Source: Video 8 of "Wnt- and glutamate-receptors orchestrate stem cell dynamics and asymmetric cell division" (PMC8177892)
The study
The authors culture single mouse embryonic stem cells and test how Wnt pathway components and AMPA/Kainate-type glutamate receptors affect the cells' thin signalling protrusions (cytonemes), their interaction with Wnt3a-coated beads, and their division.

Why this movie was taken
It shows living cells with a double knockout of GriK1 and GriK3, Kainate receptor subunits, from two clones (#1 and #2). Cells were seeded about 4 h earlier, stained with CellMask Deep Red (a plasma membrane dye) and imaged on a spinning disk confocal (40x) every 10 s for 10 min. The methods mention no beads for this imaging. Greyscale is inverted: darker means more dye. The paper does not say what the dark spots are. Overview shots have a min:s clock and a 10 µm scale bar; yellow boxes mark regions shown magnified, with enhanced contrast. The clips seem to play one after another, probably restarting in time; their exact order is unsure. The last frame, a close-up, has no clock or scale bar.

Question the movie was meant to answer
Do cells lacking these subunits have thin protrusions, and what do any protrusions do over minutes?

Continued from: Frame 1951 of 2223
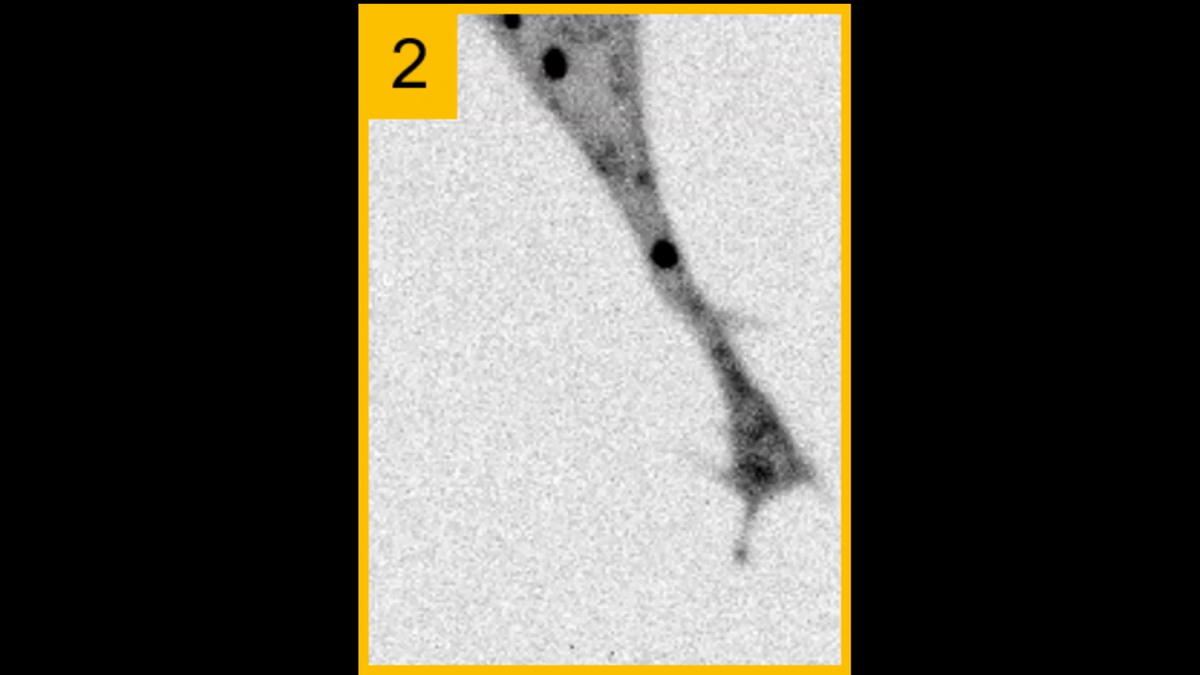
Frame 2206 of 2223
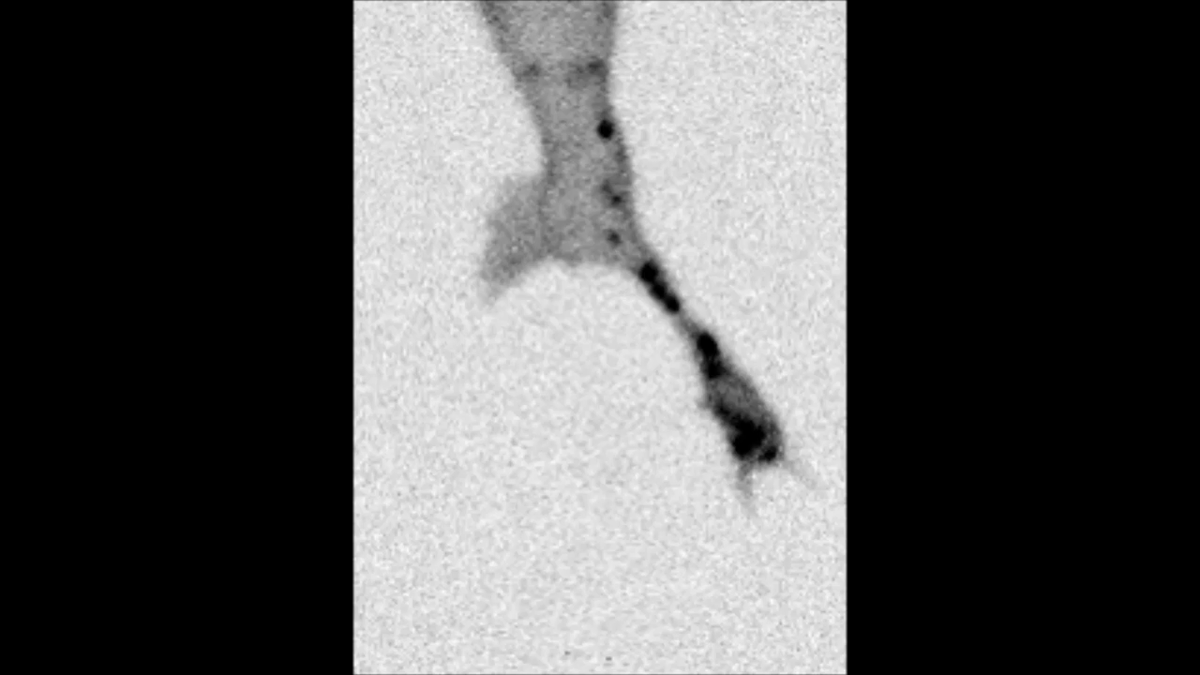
The clone #2 knockout cell regrows a knobbed thread from its fan, then shifts its strongest growth to the process's base. The first thread shortens away within about a minute while a corner spike lengthens, and the whisker broadens and goes. A second thread then grows from the same side of the fan to about 6 µm, carrying a dark bead. The bead moves outward about 2 µm in some 40 s, then back, and thread and bead are gone by about 04:20. The thread runs on beyond the bead, so this is cargo or a membrane swelling travelling within a thin protrusion, perhaps on actin, since a few µm per minute is slow for microtubule motors.

Near the body, a slender arm now rises on the opposite flank from the whisker, which was therefore not its visible precursor. A ragged sheet widens that base, rounds into a lobe and becomes a pale, pointed wing about 4 µm across. Its even dye and lack of a dark rim favour a branched-actin lamella, and a few dark spots briefly reach the lobe's margin.

The fan rounds up and narrows without the process pulling back much, and now bears two spikes roughly 3 µm long. Dark spots line the shaft and pack the tip, which fits microtubule transport of probable endosomes or lysosomes. Spikes form with or without this packing, so it neither triggers nor blocks them.

Both knockout cells therefore make short-lived thin protrusions; frequency and Wnt engagement remain untested here.

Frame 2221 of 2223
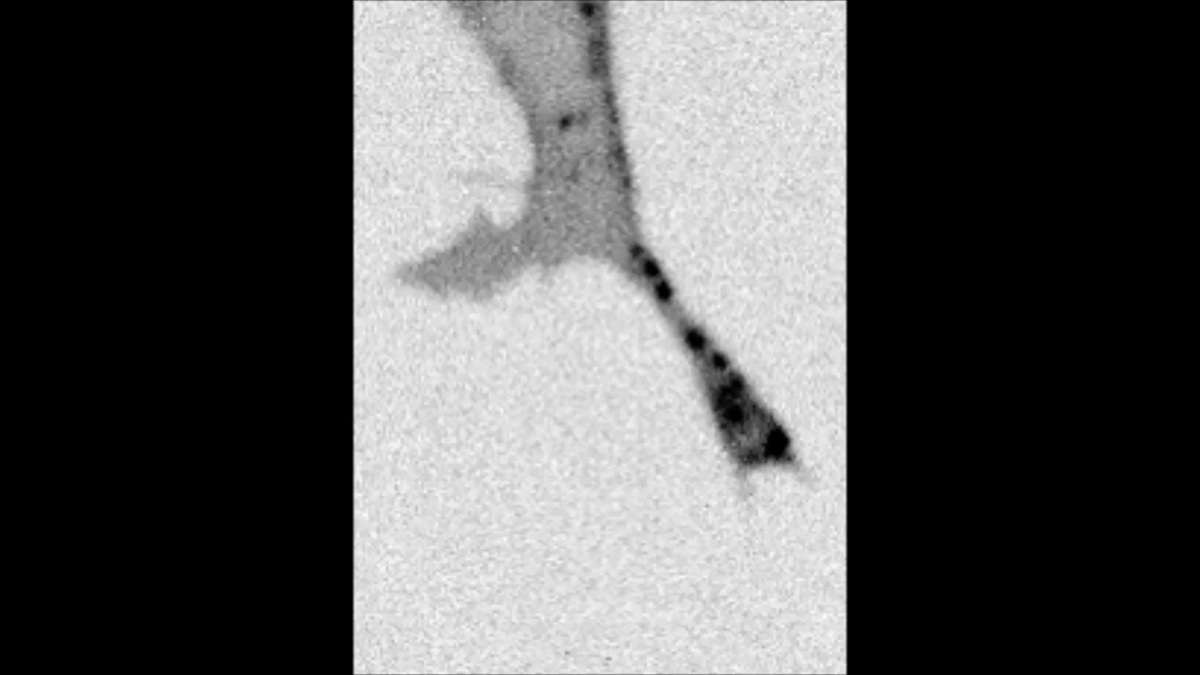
The clone #2 cell turns its lamella into a long side arm and leaves a thin thread beside it, so the sheet I described as replacing thin protrusions did so only briefly. The wing narrows to a rounded arm, roughly doubles its reach to perhaps 8 µm, then grows a pointed tip and an angular corner. The faint 4 µm thread begins as a fringe on the wing's body-facing margin and remains as the sheet withdraws from there. It could be a retraction fibre held by adhesion or an actin bundle left by the sheet; membrane dye cannot tell.

Dark spots rearrange along the shaft and fan but none enters the arm, so its extension does not need these probable organelles. Perhaps microtubules have not yet reached it.

The fan squares off, with its two spikes shorter and fainter at the corners. Protrusions therefore keep interconverting without GriK1 and GriK3, though whether any could engage Wnt remains untested here.

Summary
Mouse embryonic stem cells lacking GriK1 and GriK3 keep remodelling their edges while the cell body stays largely in place. Actin probably drives this, with branched networks spreading sheets and bundles supporting spikes; the dye shows only membrane.

The clone #1 cell starts with a spiked fan, an empty side arm and an organelle-packed tail. Its fan narrows to one spike by 01:20, forks after 07:40 and zips together by 09:20; the side arm becomes slender and beaded, and its thread kinks and shortens at the end. A veil on the tail's flank gives way to a process at least 15 µm long at 06:50, gone by 08:40.

The clone #2 cell withdraws its flank lamella by 01:00. Its packed tip sends out a swaying thread from about 02:20 to 05:00, and raises a veil at 06:40 that becomes a slanting spike by 08:30. At its other end, the fan grows a thread with a moving bead, and an arm, sheet and second arm succeed one another. Dye-rich spots, probably endosomes or lysosomes, rearrange in both cells.

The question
The movie answers this clearly for these two cells, but only partly for the knockout in general. Both have thin protrusions at the start (frames 181 and 1256). Over minutes these extend, swing, fork, shorten and disappear, and sheets often give way to spikes (frames 661, 786, 1161, 1856, 2206 and 2221). GriK1 and GriK3 together are therefore not essential for making or moving such protrusions. This agrees with earlier work in which blocking AMPA/Kainate receptors impaired Wnt-bead capture but not cytoneme formation (PMC7132109).

A wild-type cell in the companion Video 1 has similar spot-filled processes, side veils and changing thin threads. With one cell per clone, however, the movie cannot show whether number, length or speed is normal. Shape alone does not separate thin cytonemes from filopodia or retraction fibres. With no beads mentioned, Wnt engagement remains untested.

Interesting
1. Sheets often precede thin processes, and processes can also give way to sheets. Actin may switch between branched and bundled forms, or retreating sheets may leave adhesive fibres. I am confident of the shape changes, not the mechanism. Live actin and adhesion markers with Arp2/3 or formin inhibitors, beside wild-type cells, could separate these.

2. Clone #1's longest tail process grows from the flank and sweeps round while the tail tip holds still; a fainter thread and a base veil follow. Stable processes may serve as bases for brief probing. I am fairly confident of the sites, but this is one cell. Mapping many initiation sites with adhesion markers would test it.

3. Dye-rich spots fill some processes and are absent from others that still extend, including clone #2's last arm, so visible spots seem unnecessary for extension. Yet a bead travels about 2 µm out along a clone #2 thread and back. Confidence in the movement is good; whether the bead is an organelle is unproven. Rab or LAMP1 reporters, faster imaging and low-dose nocodazole could test identity, transport and membrane supply.

